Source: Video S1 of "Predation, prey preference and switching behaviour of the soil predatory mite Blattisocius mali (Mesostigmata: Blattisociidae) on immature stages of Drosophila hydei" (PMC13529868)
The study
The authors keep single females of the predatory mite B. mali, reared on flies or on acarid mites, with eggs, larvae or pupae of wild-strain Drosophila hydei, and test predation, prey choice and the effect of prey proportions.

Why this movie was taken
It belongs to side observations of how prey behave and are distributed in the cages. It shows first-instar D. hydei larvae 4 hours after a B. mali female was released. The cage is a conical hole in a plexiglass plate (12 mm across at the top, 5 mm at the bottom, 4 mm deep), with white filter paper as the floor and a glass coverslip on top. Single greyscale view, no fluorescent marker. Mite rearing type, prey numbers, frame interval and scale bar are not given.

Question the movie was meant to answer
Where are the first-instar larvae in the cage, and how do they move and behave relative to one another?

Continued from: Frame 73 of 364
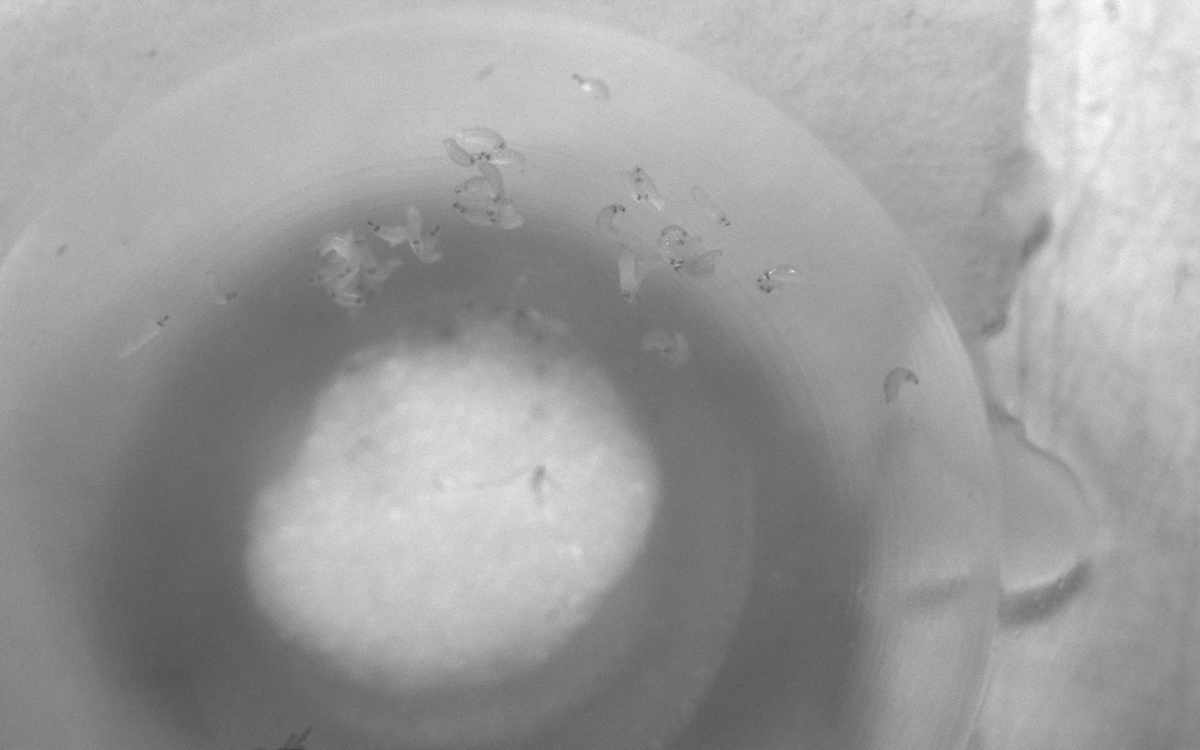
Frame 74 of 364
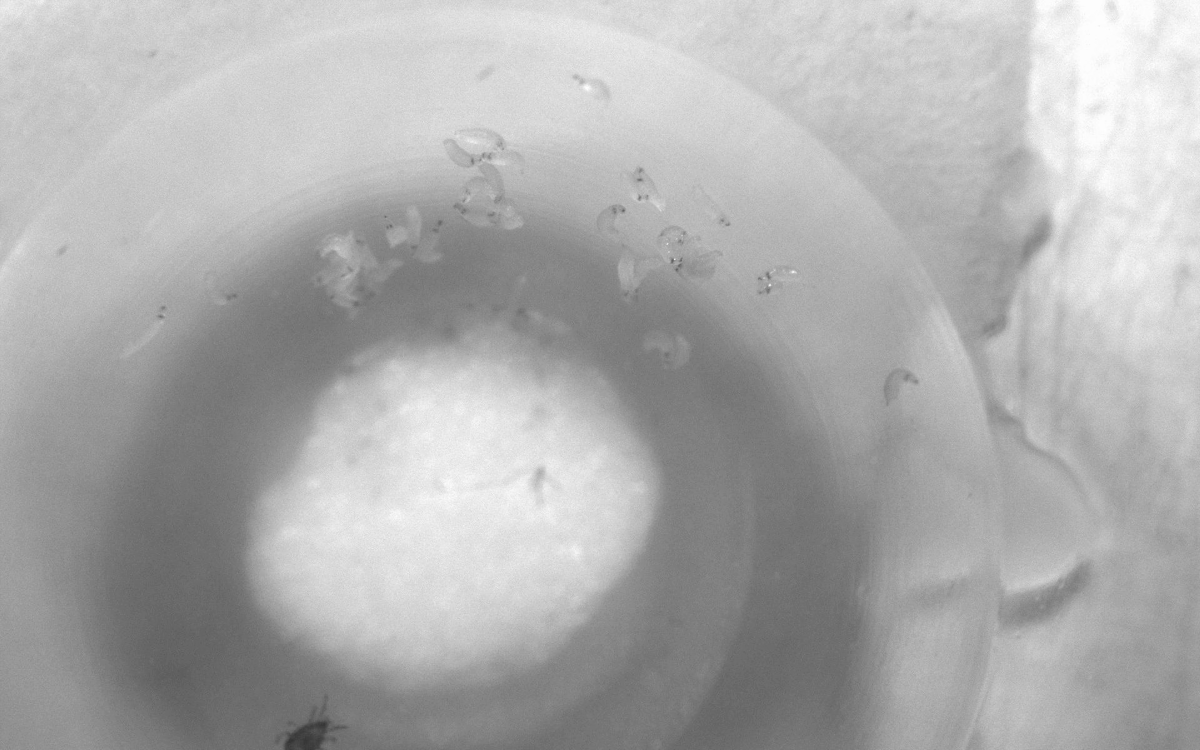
The dark legs at the lower edge do belong to the mite, and she is walking back into view: most of her body and her spread legs now show, after an advance of roughly half a body length or more in one frame. She heads inward, toward the area over the paper floor, so her search is not confined to the rim. Her legs look fairly crisp while the paper just beside her is blurred, so she is probably high in the cage, walking upside down under the coverslip. If so, she could cross above larvae without touching them, and overlap alone would not prove an encounter.

The larvae are far beyond her reach and keep flexing in place. The single on the opposite wall bends its mouth end outward while its tail stays put, and in the nearest group a projecting larva draws its mouth end back as a groupmate's mouth end appears on the other side. Nothing suggests a response to her return.

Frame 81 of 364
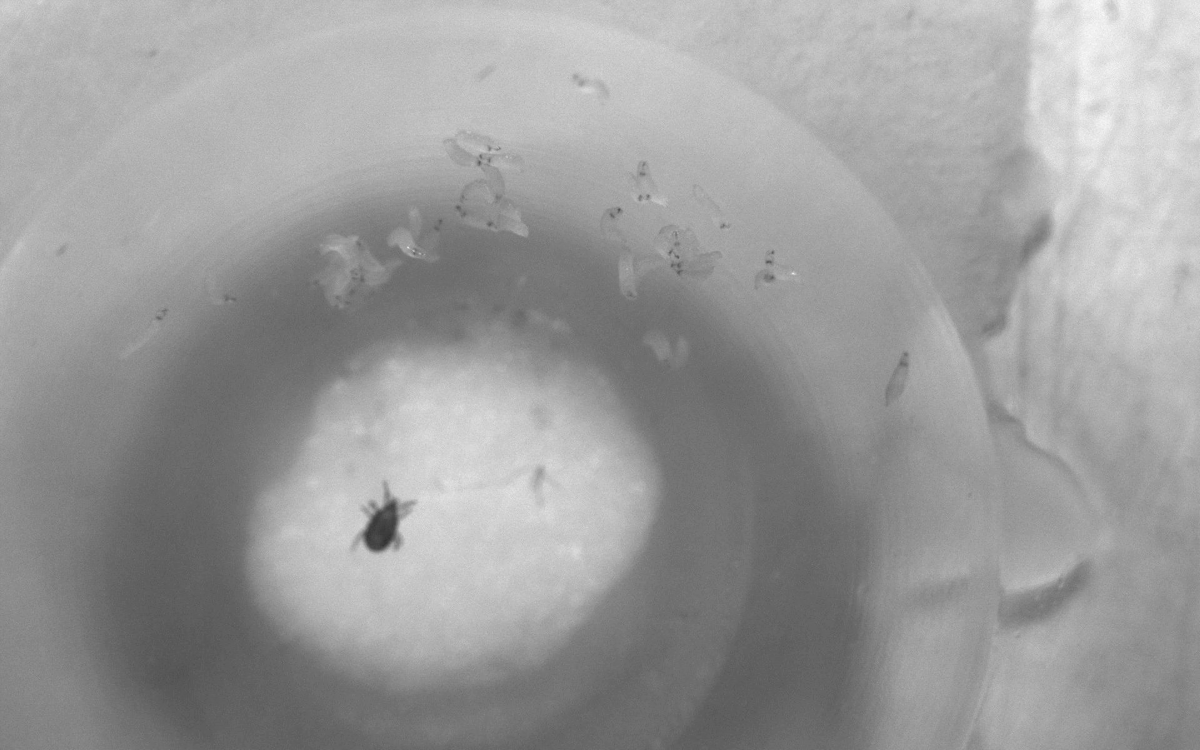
The mite now leaves the cage edge and crosses the open centre over the paper, an almost straight walk of about four body lengths. She keeps a near-constant pace of roughly half a body length per frame, with her forelegs spread ahead. Her pace and outline barely change as she passes from above the wall to above the floor, and she stays sharper than the paper, which supports her walking under the coverslip. Her course points toward the larval side of the cage, but the nearest group is still about four body lengths away. A straight search path would look the same as attraction to prey odour.

The lone side-wall larva holds its hook until frame 77, then by frame 79 has straightened, mouth end toward the rim and tail in place. With the mite far away, this further weakens the touch-reflex reading of its earlier swing. An outer-group larva also swings its mouth end rimward, but the groups neither disperse nor move together as she advances.

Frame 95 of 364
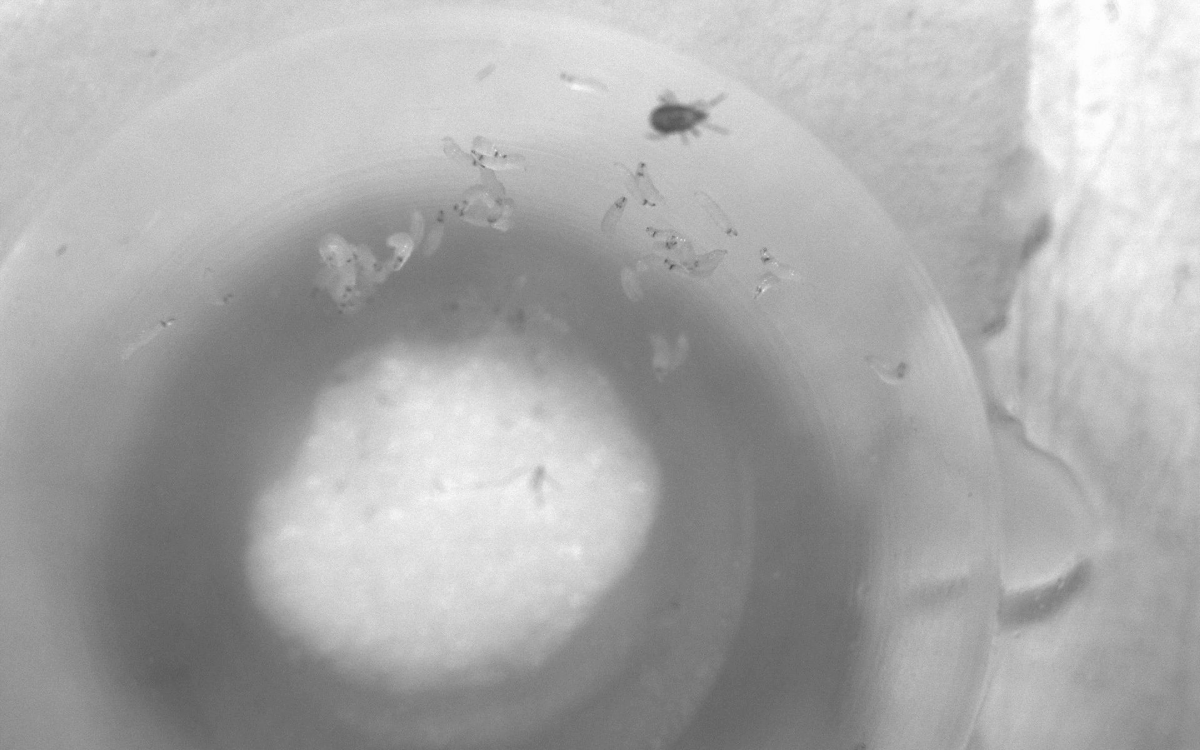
The mite carries her search straight through the larval zone without stopping to feed. She leaves the area over the paper, speeds up from about half to one body length per frame, passes through the gap between the upper and middle groups, then slows and turns along the rim. At frame 90 she is right beside the upper group, perhaps overlapping a member's edge, and at frame 92 a front leg overlaps the rear of the near-rim larva, yet she does not pause at either. This weakens the idea that prey odour drew her in. She looks softer than the larvae there and as soft as over the paper, which fits walking under the coverslip above them. Satiation remains possible.

The groups stay in place after she passes. An outer-group larva uncurls by frame 88, before she is close. The near-rim larva is already straightening before she reaches it and hardly changes as the leg overlaps it. The lone side-wall larva swaps its fixed end: between about frames 88 and 93 its mouth end stays put while its rear swings free toward the cage centre, with the mite many body lengths away. Hind-end anchoring is therefore not permanent, and the mouth hooks can probably hold the body too.

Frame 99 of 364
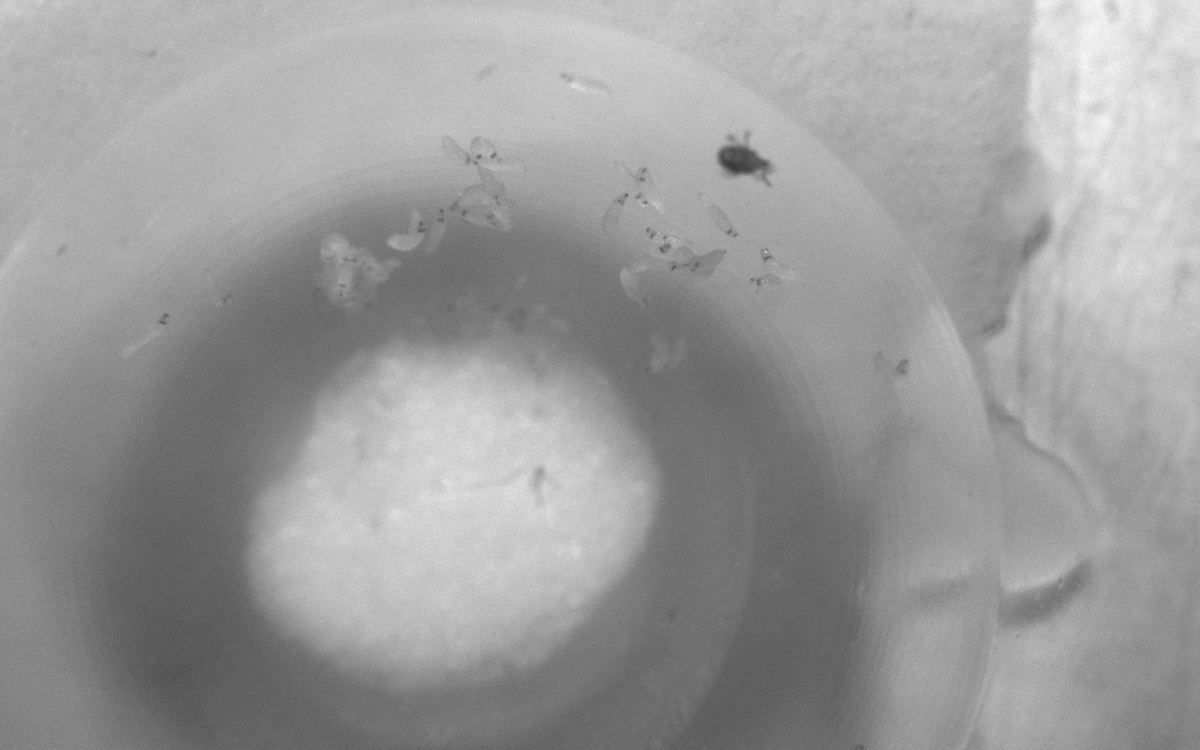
The mite's search slows almost to a stop between the rim and the outer larval group. She walks roughly half a body length per frame until frame 98, then barely moves while her front end turns slightly toward the lower wall and her visible legs bunch up. The nearest larvae lie roughly one to two body lengths away, so she is not feeding. Probably she is sampling or changing course; a brief rest is equally possible.

The clearest larval movement occurs far from her. A larva between the compact cluster and the upper group swings its mouth end from the paper side toward a neighbour by frame 97, then bends it rimward by frame 99, while its body stays in place. This wide arc fits head sweeping and shows that a larva held in place can still reach its neighbours, though the frames do not show whether touch guides it. The lone side-wall larva curls its free rear further, its mouth end still fixed, before the mite is near. Smaller shifts in the outer group are not synchronised, and no larva disperses as she slows.

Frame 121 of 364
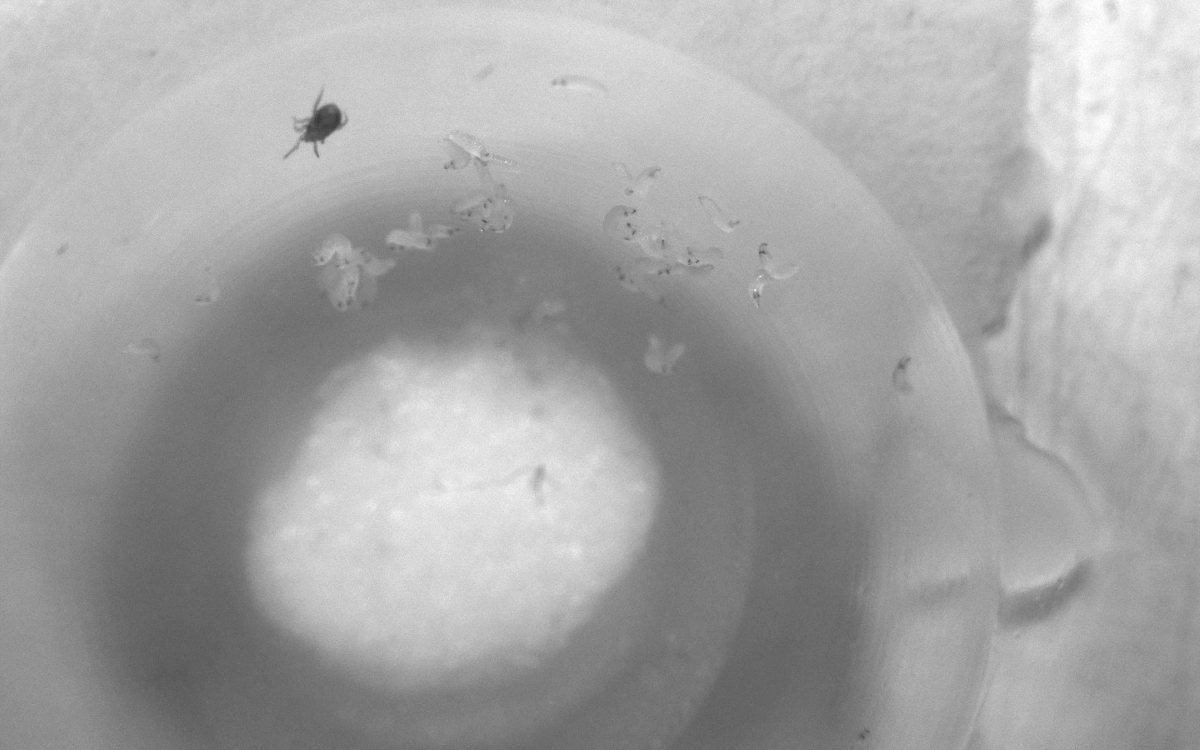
The mite's near-stop resolves into a reversal: by frame 103 she faces back the way she came, which favours a change of course over rest. As she turns, a leg reaches the upper end of the single beside the outer group (frame 101), but she leaves it. She re-searches the rim and crosses the near-rim larva between frames 110 and 114, her body covering it at 112 to 113. Her pace falls to about a fifth of a body length in one step as she reaches it, as on her first pass, then rises to most of a body length per frame. Similar dips occur with no larva near, so this need not be a check. She neither seizes the larva nor stays with it. It keeps its place, looks intact and ends only slightly arched. Low feeding motivation fits, or walking under the coverslip just out of reach.

Larvae elsewhere keep moving from fixed sites. The single on the opposite wall pulls its stretched front end back by about frame 106, with the mite still far away. Middle-group members swing their mouth ends inward, bringing several close together by frame 110. That could be touch-guided, but random sweeping in a tight cluster would produce the same contacts. The groups hold together.

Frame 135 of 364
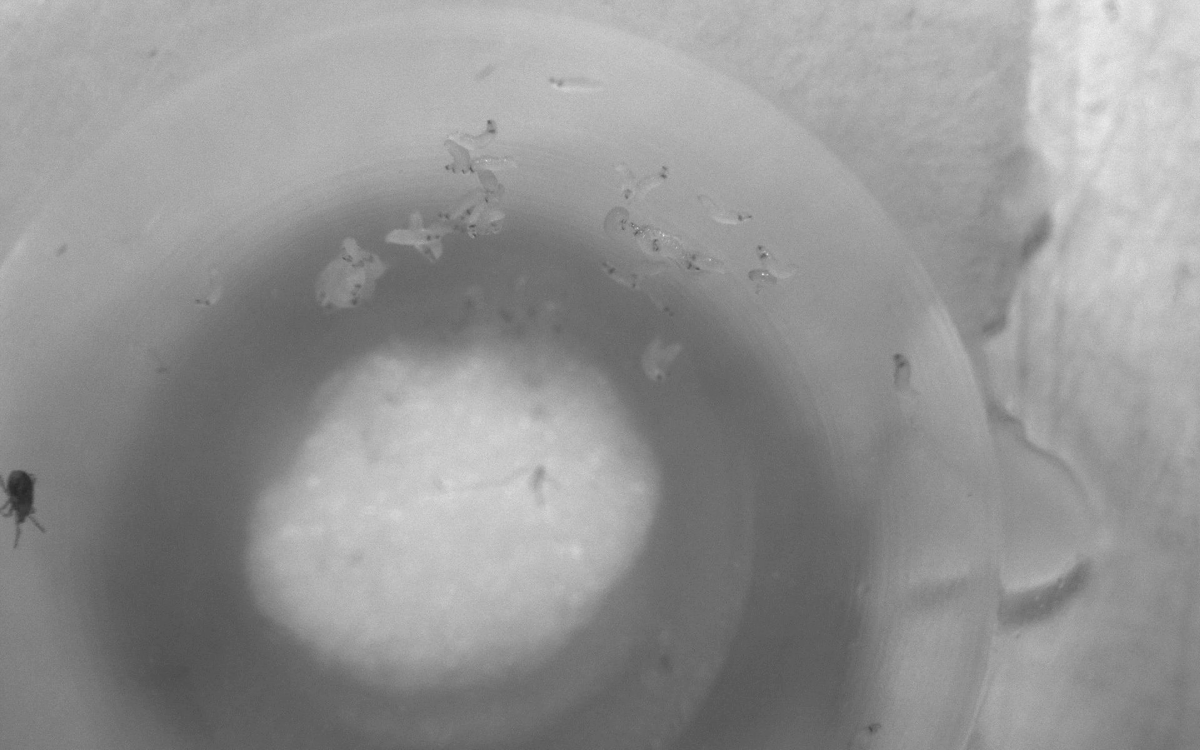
The mite keeps searching at a steady pace of most of a body length per frame and again passes larvae within easy reach of her path. By frame 123 she is about two body lengths from the compact cluster nearest her route, and at frame 126 a hind part of her overlaps or touches the rear of the upper single on the opposite wall. She neither slows nor turns in. Around frame 130 she bends her course to follow the cage edge, so edge following still guides her. From about frame 121 to 128 she is much sharper than when she crossed under the coverslip, as sharp as the wall larvae, so she has probably moved onto the wall at their depth. Walking at another height therefore explains this pass poorly, and low feeding motivation, or not noticing prey behind her forelegs, fits better.

The upper single keeps its posture. The lower single stretches toward the paper by about frame 128, while she passes roughly two body lengths away, then appears shorter by frame 135. Disturbance is possible, but similar strokes occurred without her. The compact cluster draws together only after she has gone, an upper-group larva reaches rimward, and the distant side-wall larva straightens about its fixed mouth end. These moves still look independent, and no group disperses.

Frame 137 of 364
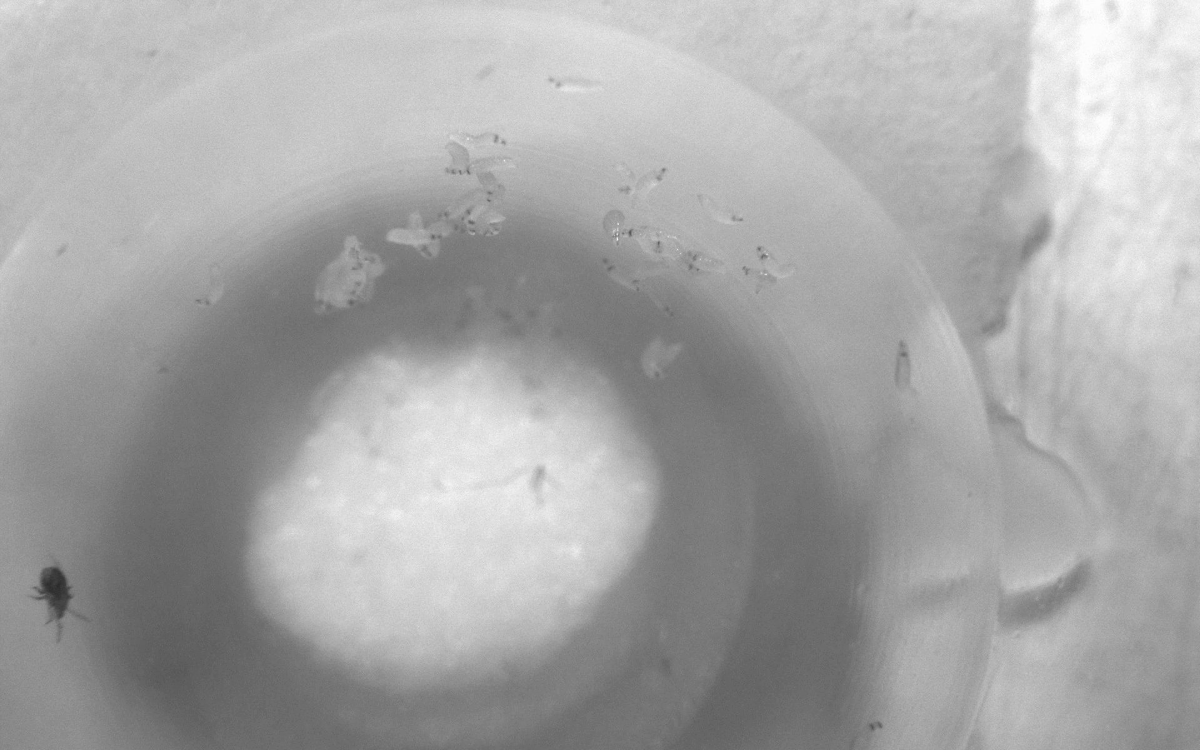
The mite keeps searching along the wall away from the larvae, covering about one body length in the first frame step and somewhat less in the second. One front leg reaches ahead while another is held out toward the cage centre, so she is probably still sampling the surface in front and to one side. No larva is visible within her reach, so the small drop in pace is not prey handling, and it is too brief to call a pause.

The larvae keep moving on their own, with the predator far off. In the upper group, the larva that had reached rimward lowers its mouth end sideways over its neighbours in two successive steps, its rear staying within the group. Across the cage from the mite, the lone side-wall larva extends into a thin, straight posture. A mouth end also shifts at the edge of the compact cluster. These separate strokes again fit spontaneous probing from held positions, and no group disperses.

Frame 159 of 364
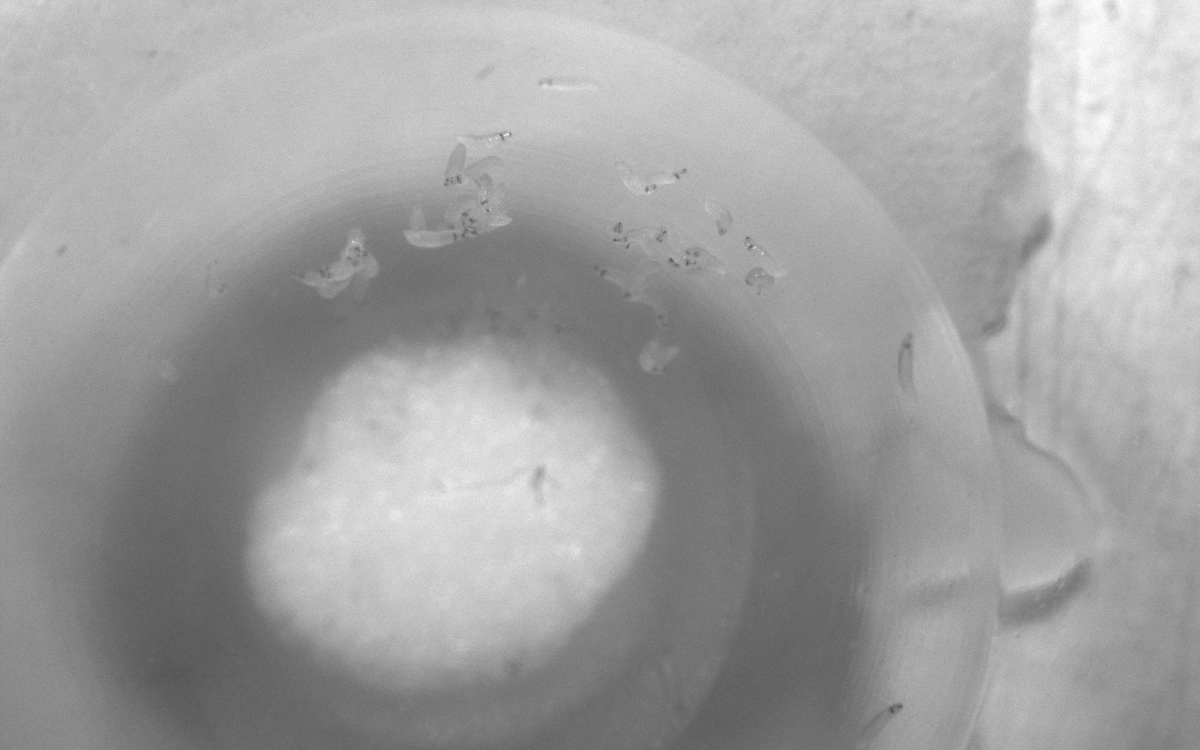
The larvae keep rearranging their bodies long after the mite walks out of view, by frame 144, so her visible presence is not needed to sustain this activity. She leaves at over half a body length per frame along the wall without meeting a visible larva; what she does in the hidden lower part is unknown.

The compact cluster, rounded at first, opens into several projecting bodies, with one thin front end reaching outward by frame 159. Its earlier tightening was therefore temporary, probably from members sweeping inward rather than lasting aggregation. Beside it the opposite happens: a larva lying between this cluster and the upper group shifts about a third of a body length forward between frames 139 and 156, rear included, and its mouth end joins a tight knot of mouth ends at the edge of the upper group. This is slow travel toward neighbours, so membership is not quite fixed. Close to the outer group, a single larva stretches thin by frame 141, then arches and curls; within that group, one member ends stretched beside a curled neighbour. On the lower side wall, another larva reaches up into view, mouth end leading.

Most larvae still change posture more than place, which fits local probing or struggling in a moist film. The knot could reflect mutual attraction, but one larva pulling itself into chance contact would look the same.

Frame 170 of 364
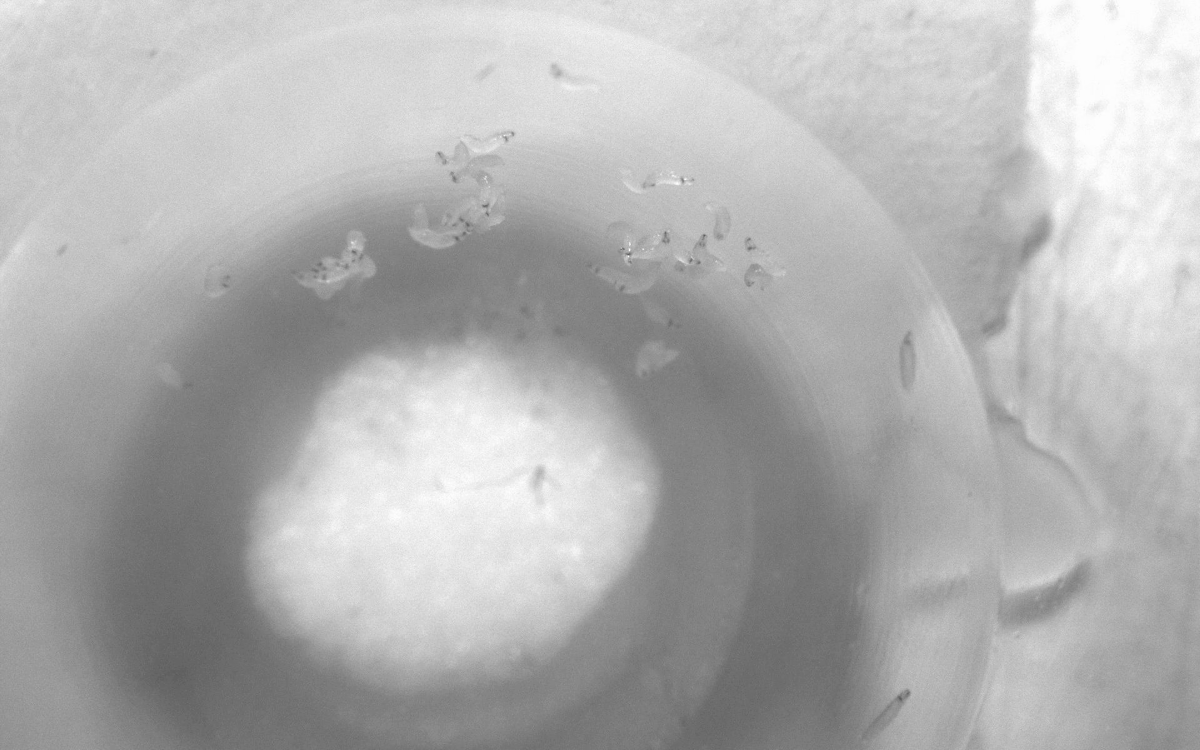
The larvae keep probing from fixed sites for another whole interval with no mite in view, which strengthens the case that this activity is self-generated. The near-rim larva lies straight until about frame 161, then by frame 163 bends its mouth end toward the rim and holds that hook while its rear stays put. In the upper group, a larva that lay lengthwise gives way to mouth ends reaching sideways by about frame 165, and middle-group members re-bend around their neighbours. The compact cluster ends with several mouth ends lined up on one side, probably by overlapping sweeps, as no common start is evident.

On the lower side wall, a larva draws its front end in by frame 168 and extends it again by frame 170, another stroke without clear travel. Such repeated reaching without progress fits bodies held by a moist film, though voluntary head sweeping remains possible. Groups and singles keep their sites, with no sign of joining or dispersal.

